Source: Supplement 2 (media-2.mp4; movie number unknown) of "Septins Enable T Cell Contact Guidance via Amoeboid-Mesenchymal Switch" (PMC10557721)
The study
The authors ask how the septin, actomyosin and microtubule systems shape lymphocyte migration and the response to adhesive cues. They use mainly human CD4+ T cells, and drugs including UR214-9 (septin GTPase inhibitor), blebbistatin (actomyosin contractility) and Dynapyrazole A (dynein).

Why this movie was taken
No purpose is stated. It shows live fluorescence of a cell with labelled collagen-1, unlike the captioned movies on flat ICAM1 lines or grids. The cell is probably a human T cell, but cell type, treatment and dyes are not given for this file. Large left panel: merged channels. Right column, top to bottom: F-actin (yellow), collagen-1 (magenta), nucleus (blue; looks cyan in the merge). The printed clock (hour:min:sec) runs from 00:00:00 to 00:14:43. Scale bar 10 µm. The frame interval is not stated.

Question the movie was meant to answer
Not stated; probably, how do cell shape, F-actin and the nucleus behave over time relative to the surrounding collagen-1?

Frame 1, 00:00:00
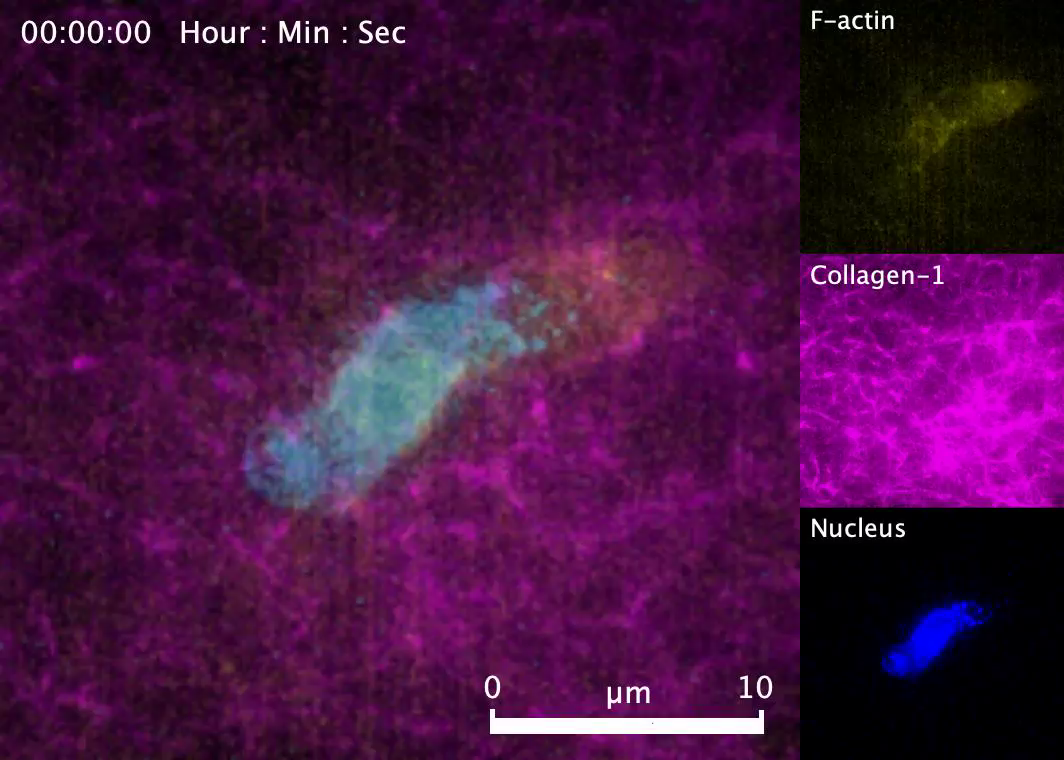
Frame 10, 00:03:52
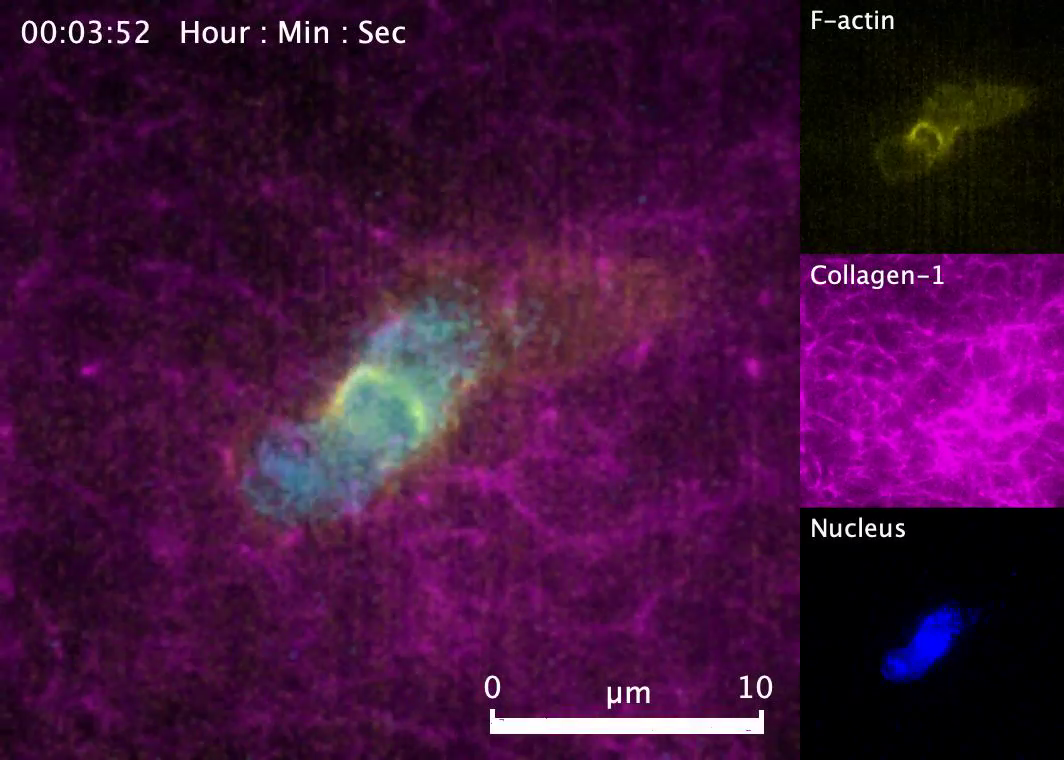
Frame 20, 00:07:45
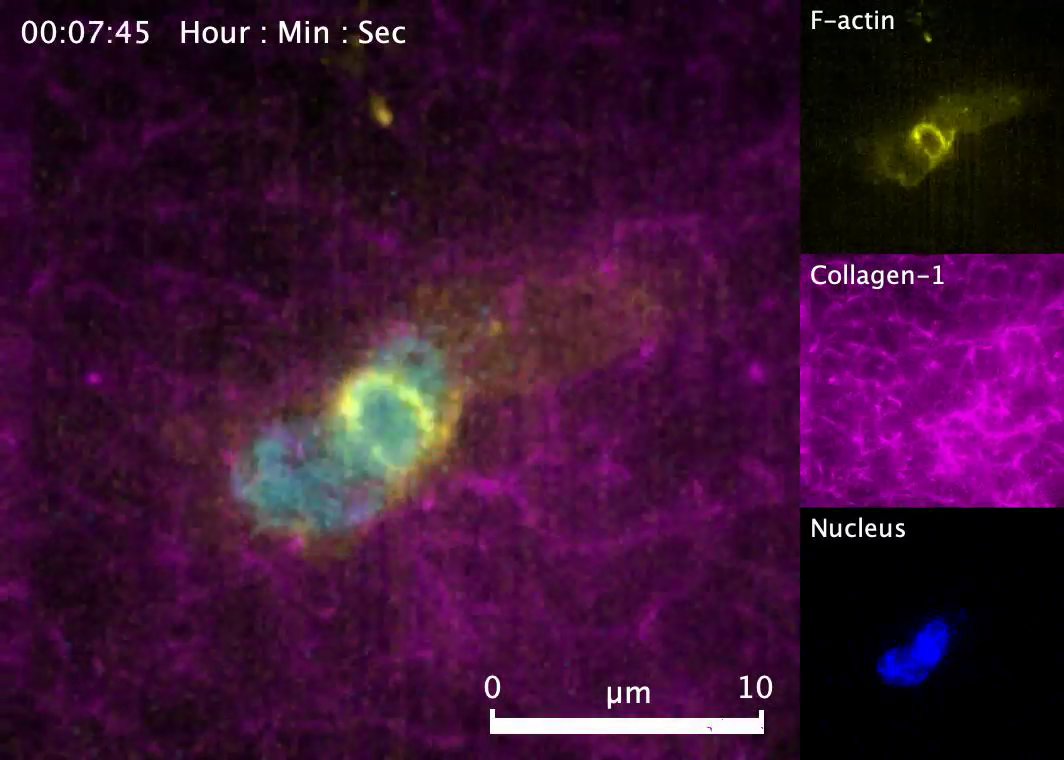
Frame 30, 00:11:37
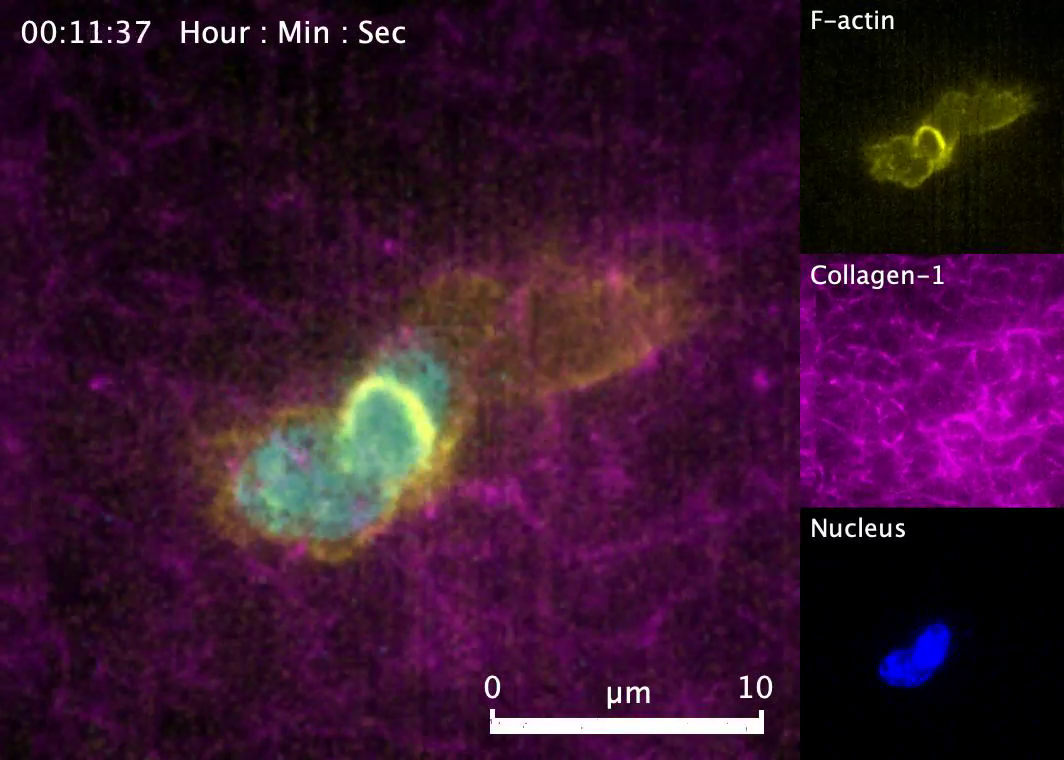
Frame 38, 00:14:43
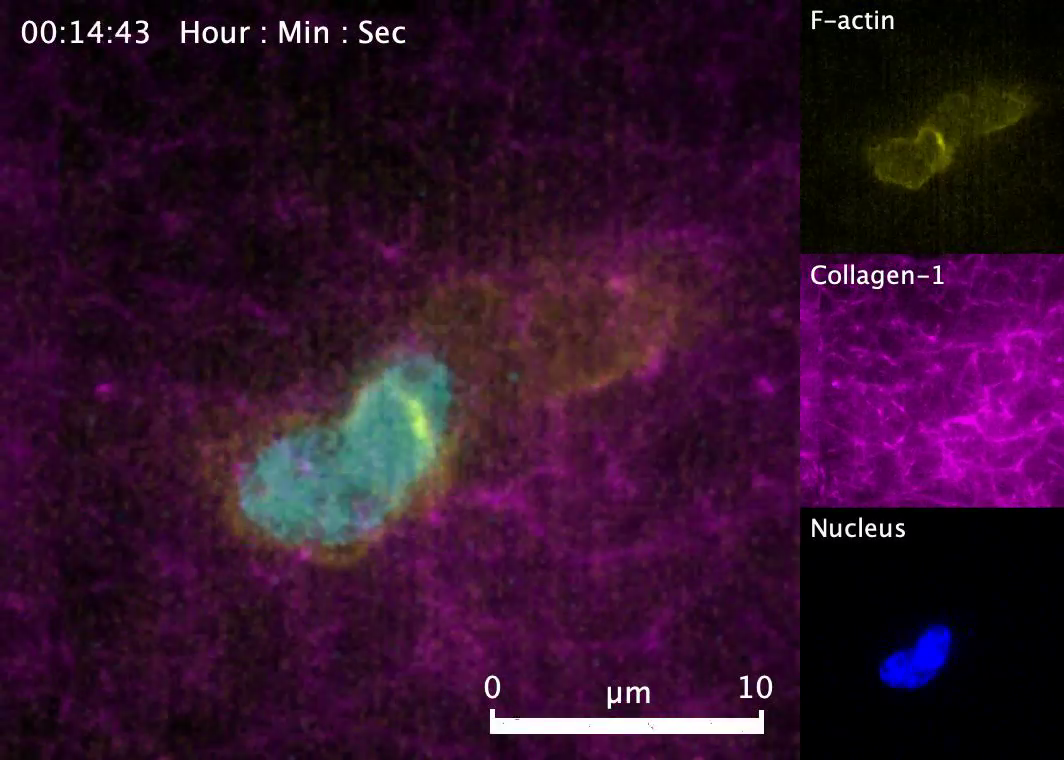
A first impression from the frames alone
Transient F-actin arc that becomes a ring and then an arch stays at one matrix site while the nucleus slides past it. Seen: an arc just under 3 µm wide appears by 00:00:46, nearly closes at 00:06:58-00:07:45, reopens as a dense one-sided arch peaking around 00:09:18-00:10:04, and shrinks to a flank streak by 00:14:43. It keeps nearly the same diameter and place in the collagen while 3-4 µm of nucleus passes. Established: dendritic cells assemble perinuclear or central F-actin in constrictions. Inference: this is neither a tightening belt nor actin riding on the nucleus. It could be cortex folded around a fixed contact, possibly a septin-stabilised partition or an actin cup pushing on the matrix. A ring seen face-on over a nucleus lying lengthwise is unusual geometry for a squeezing belt.

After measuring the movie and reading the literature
Actin arch marks where a nucleus squeezes through
In one cell, probably a T cell, crossing a collagen gel, a 3 µm ring-like band of actin stayed within about half a micrometre of one spot while the nucleus moved about 3 µm past it; what the band does is untested.

A migrating leukocyte must bring its nucleus through gaps in the matrix. This file shows one cell, probably a human T cell, doing so in labelled collagen. Everything about matrix position rests on 1 of 1 cell and 20 time points, looped about four times. The deciding test, a z-stack, cannot be run, and there are no myosin, septin or drug data.

The observation holds. An F-actin arc about 3 µm across appears within the first minute, nearly closes at 7-8 min, becomes a dense arch at 8.5-11 min and fades to one flank by 14.7 min. During the first six minutes the nuclear centroid moves about 3 µm past it, and the share of nuclear signal behind it falls from 0.70 to 0.30. The arch does not ride on the nucleus. How well it is fixed to collagen depends on the measure. Cross-correlation gives at most about 0.3 µm relative to the gel. Circle fits give up to 0.5 µm per axis and do not separate gel from microscope coordinates over the whole clip.

Several measurements narrow the first reader's account. The nucleus stops at about 6 min, before the dense phase. That brightening is mostly shared with the far end of the cell, so whole-cell actin or focus contributes; the ring-to-far-end ratio rises only from about 4.0 to 5.5 and then falls. Diameter drops by about 10%, from 3.1-3.3 to 2.8-3.1 µm, yet the nuclear waist does not narrow when actin rises. Tightening is neither shown nor excluded.

The best reading is a cortical collar at a pore, seen obliquely. From about 5 min the nuclear waist lies within the ring, with wider nucleus on both sides, and the upper-left limb ends at the nuclear notch. Earlier, the nuclear minimum was outside the ring. No bright collagen fills the ring, but any cell body would look dark. A cortex fold changing tilt remains a serious rival. An outward-pushing cup fits less well, since the centre is dark and nearby collagen shifts no differently from the rest.

In another movie, 2 of 2 cells show actin at nuclear notches by eye, but scoring did not confirm it. The source paper's T cell work is on flat ICAM1 and does not discuss this. The nearest opened result is constriction-bound perinuclear actin in dendritic cells. What remains new is the arch shape and its registration to collagen in one probable T cell. I recall a later paper of this group on cortical rings at collagen contacts, which I could not open and which may already report this. Interest is modest.

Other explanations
(1) In-plane edge of a larger cortex fold changing tilt or focus (about 25%). For: actin brightness doubles at the far end of the cell too, the arch opens on one side, and fitted diameter and centre shift slightly. Against: an arch in nearly the same place for 14 min, at the notch. The deciding z test cannot be run. (2) Actin cup or central pool pushing matrix outward (about 10%). Against: dark centre (44-90 against limbs of 75-235) and no local collagen shift beyond about 0.1 µm; fine or axial deformation untested. (3) Cortex around a fibre crossing the cell (about 3%): no bright collagen inside the ring, but an axial fibre could be missed. (4) Actin riding on the nucleus (about 1%): rejected by the 3 µm relative motion. (5) Drift artefact (about 1%): the 3 µm slip exceeds the 1.2 µm drift under either registration. Cytokinesis is unlikely: one nucleus moves through intact.

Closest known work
Nearest opened: PMC4796365. Dendritic cells accumulate Arp2/3 actin around the nucleus, limited in space to the constriction and in time to nuclear deformation, also in 3 mg/ml collagen; described as not a contractile actomyosin ring. Same: transient constriction-bound actin at a squeezed nucleus. Differs: dendritic cells, no annulus registered to collagen. What is left as new against it: ring or arch shape, registration to labelled collagen, probable T cell, and persistence after the nucleus stops, all from 1 cell. PMC12307229 (opened): confinement-induced central actin pool in dendritic cells pushing matrix outward ahead of the nucleus; a pool, not a ring at the waist. PMC8416057 (opened): hour-glass T cell nuclei in dense collagen; F-actin cortical, no ring in the passages read. PMC13689686 (opened): septins along perinuclear actomyosin cables in confined cancer cells. PMC10557721 is the source (opened). Lead from memory, not tested: a 2024 Science Advances paper of the same group on septins and cortical actomyosin partitioning in T cells, recalled as describing F-actin rings at collagen contacts. A guessed id was not in the collection, nor was Tooley 2009, PMC3777658. If the recollection is right, the finding is already published.

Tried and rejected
A free circle search locked onto inner and outer edges, with unstable diameters of 1.6-3.3 µm; replaced by ray-based fits and cross-correlation, which disagree by a few tenths of a micrometre on fixation. Automatic waist/actin matching in media-3 did not confirm the match seen by eye. The claim that the ring brightens mainly after the nucleus stops was weakened: most of the rise is shared by the far end of the cell. Ten searches returned no openable paper on T cell cortical rings in collagen.

